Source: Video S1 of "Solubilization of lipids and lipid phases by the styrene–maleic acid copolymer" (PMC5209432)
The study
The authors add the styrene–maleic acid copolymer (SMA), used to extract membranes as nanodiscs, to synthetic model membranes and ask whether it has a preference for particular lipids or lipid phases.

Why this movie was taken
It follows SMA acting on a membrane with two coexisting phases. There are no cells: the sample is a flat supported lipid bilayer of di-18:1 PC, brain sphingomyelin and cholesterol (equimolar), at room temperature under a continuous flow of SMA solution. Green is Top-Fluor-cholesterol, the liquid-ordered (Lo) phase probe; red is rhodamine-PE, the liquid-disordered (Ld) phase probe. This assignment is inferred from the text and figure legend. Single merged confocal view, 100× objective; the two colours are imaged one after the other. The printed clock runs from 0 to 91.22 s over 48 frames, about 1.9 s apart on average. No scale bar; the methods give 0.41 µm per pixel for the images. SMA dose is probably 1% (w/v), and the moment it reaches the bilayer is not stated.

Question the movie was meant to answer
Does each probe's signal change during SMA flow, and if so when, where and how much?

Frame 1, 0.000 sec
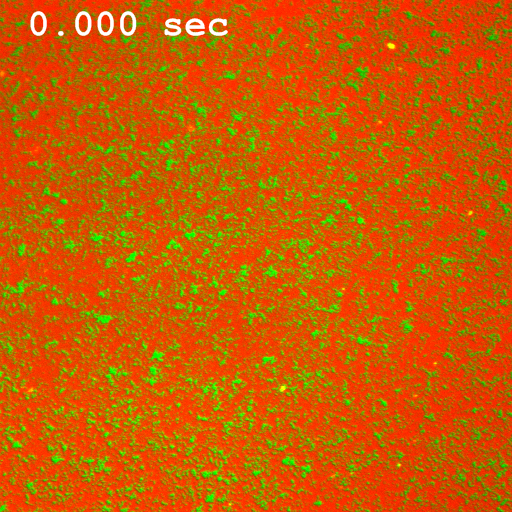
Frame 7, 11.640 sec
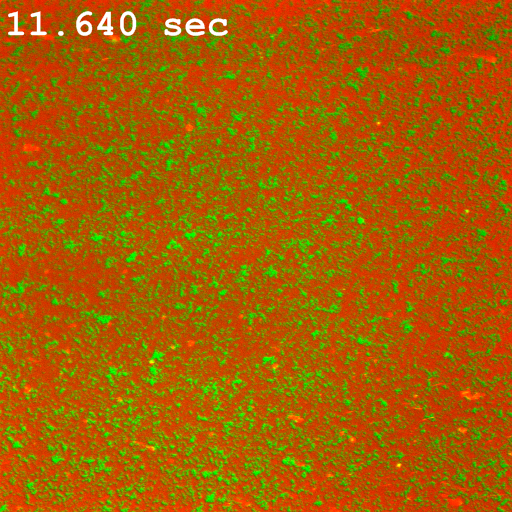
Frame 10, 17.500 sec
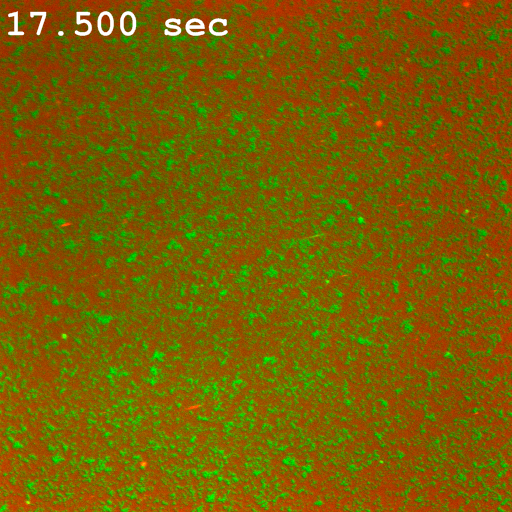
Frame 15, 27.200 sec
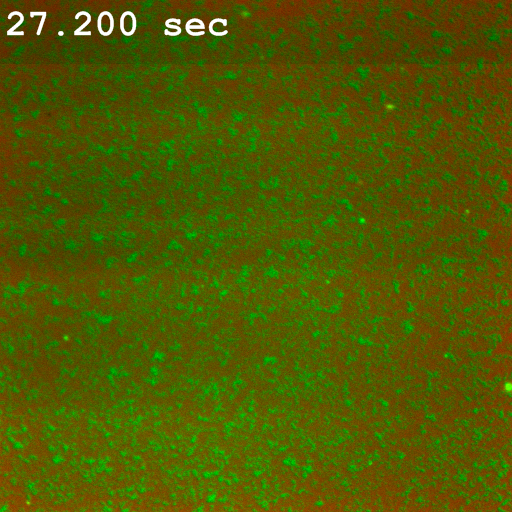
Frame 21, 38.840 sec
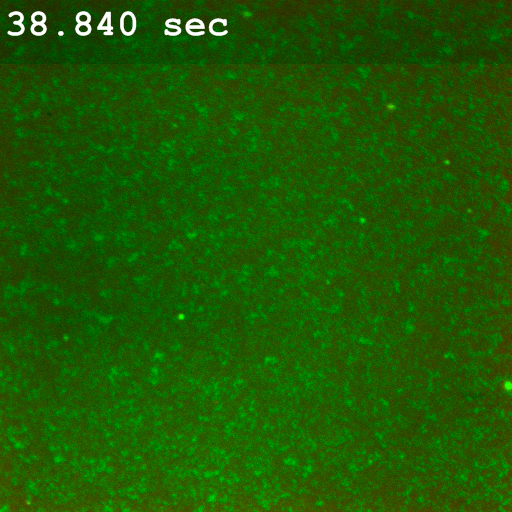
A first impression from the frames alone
Abrupt, short-lived burst of rhodamine-rich patches and streaks. Seen: many patches and streaks appear within one roughly two-second scan at 11.6 s, are most numerous at 13.6 s and mostly gone by 15.6–17.5 s. They carry little extra Top-Fluor-cholesterol. Established: an amphiphile inserting into a bilayer can add area, and a supported bilayer can shed excess area as protrusions. Inference: SMA may first swell the Ld phase, which buckles and is sheared off before or during extraction. A passing plug of lipid debris at the solution front is the main alternative. An expansion step before solubilization is not described in the background.

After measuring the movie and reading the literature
Brief lipid blobs as fluid membrane dissolves
As the fluid part of an artificial membrane starts to dissolve in a flow of polymer, red lipid blobs and threads appear for about three seconds; half of the first round ones stay in place for one more frame, but whether they come from that membrane or from upstream is untested.

What decides the cause is missing: there is no buffer-only switch, no marker of the polymer front and no second movie. What follows concerns one burst in one field.

The burst is real. With the fixed domain pattern subtracted, two to six red objects per frame become 66 and 124 in frames 7 and 8, then fall to 36, 22, 13 and 4, with negative blobs at 0-4 throughout. A pre-burst reference gives the same answer. The top strip of each image is out of sequence in green, which explains late streaks at the top of frame 7. In scan time the onset is near 12.6 s, and the burst lasts about three seconds before fading. Fast loss of the fluid-phase dye starts in the same part of frame 7. The objects hold at most 0.6% of red at any moment.

Early and late objects differ. Of 38 round objects in frame 7, 35 are new, 19 remain at the same site in frame 8 (2.7 expected), and none remains in frame 9. Of 53 round objects in frame 8 only three remain, which is chance level. So attachment, if that is what it is, belongs to the first moments. Most later objects are left-leaning streaks, as expected for particles carried sideways during a raster scan.

Elongated objects leaning the other way number 10, 11 and 1 in frames 7-9. Their right end is still bright in the next frame in 5 of 10 and 2 of 11, their left end in 0 of 10 and 1 of 11; left-leaning streaks show no such effect. That fits threads held at one end. It is not uniform: brightness along the threads shows no heavy end, large left-leaning streaks also occur, and only one thread was followed by a ball, while another ball landed without a thread.

I put local protrusion with partial shedding at about 50%, and lipid arriving from upstream at about 40%. A uniform image drift beginning in frame 7 leaves room for a mechanical trigger. Swelling of the fluid phase was not seen, and round frame-7 objects do not favour it.

Figure 4 of the paper shows untreated and five-minute samples only, and the text I read does not mention the event. Tubules before disruption or solubilization of supported bilayers are known for fatty acids and SDS, and SMA is known to insert and fracture membranes. What would be new is the polymer and the Ld-type composition of the pieces. A buffer-only switch with a tracer dye would settle it.

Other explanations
1. Lipid from upstream (vesicles, debris or pieces shed by SMA there) arriving with the front, some pausing on the surface: about 40%. For: streaks dominate later (48 left-leaning of 59 sheared in frame 8); debris already passes before (frame 5); one ball landed; 35 of 38 early round objects appear with no precursor, as deposition would also give. Against: brief attachment at onset and right-end persistence. The movie cannot separate material shed locally from the same material shed a field upstream.
2. Flow or pressure jump alone, without SMA action: about 8%. For: a uniform image drift of about 0.2 px per frame in both colours and all quadrants begins in frame 7. Against: faster red loss at the same time, though that can also be coincident SMA arrival.
3. Focus, noise, display scaling: about 2%. Against: negative controls; red sharpness 0.110 to 0.120, no blur. Green sharpness does fall (0.172 to 0.153), in line with loss of Lo/Ld contrast.

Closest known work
Nearest, opened: PMC9626702. It reports tubulation (undecanoic acid) and budding (monoundecanoin) of supported bilayers from QCM-D, and summarises fluorescence work in which lauric acid and SDS made protruding tubules followed by incomplete disruption or complete solubilization. Same: amphiphile on a supported bilayer, protrusions before or with loss. Left as new: SMA, a phase-separated bilayer, Ld-type dye content, and a burst of seconds. The primary imaging papers were not opened.
Opened: PMC8775805, reversible budding by one detergent, rapid solubilization by Triton X-100, QCM-D. PMC10253177, lauric acid tubules, SDS complete removal, QCM-D. PMC8280715, SMA inserts and fractures vesicle membranes (SAXS) and cites pores in supported bilayers; no micrometre protrusions in passages read. PMC4698303, SMA review; keyword passages gave nothing relevant.
Not opened: PMC10598287 (abstract), budding by lysolipid insertion.

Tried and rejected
Median-filter blob counts were swamped by the static pattern. Thread-end brightness asymmetry: null. Ld-site preference: null in frame 7, small in frame 8. Static Ld expansion: not found, pattern only drifts uniformly. Persistence of round objects in frame 8: at chance. Low-threshold green rise (27, 50, 45 objects in frames 6-8) is mostly texture and starts before the red burst, so not used. Tracking of mobile streaks is impossible: at about 1.4 px per scan line they leave between frames. Ten searches found no SMA tubulation paper.

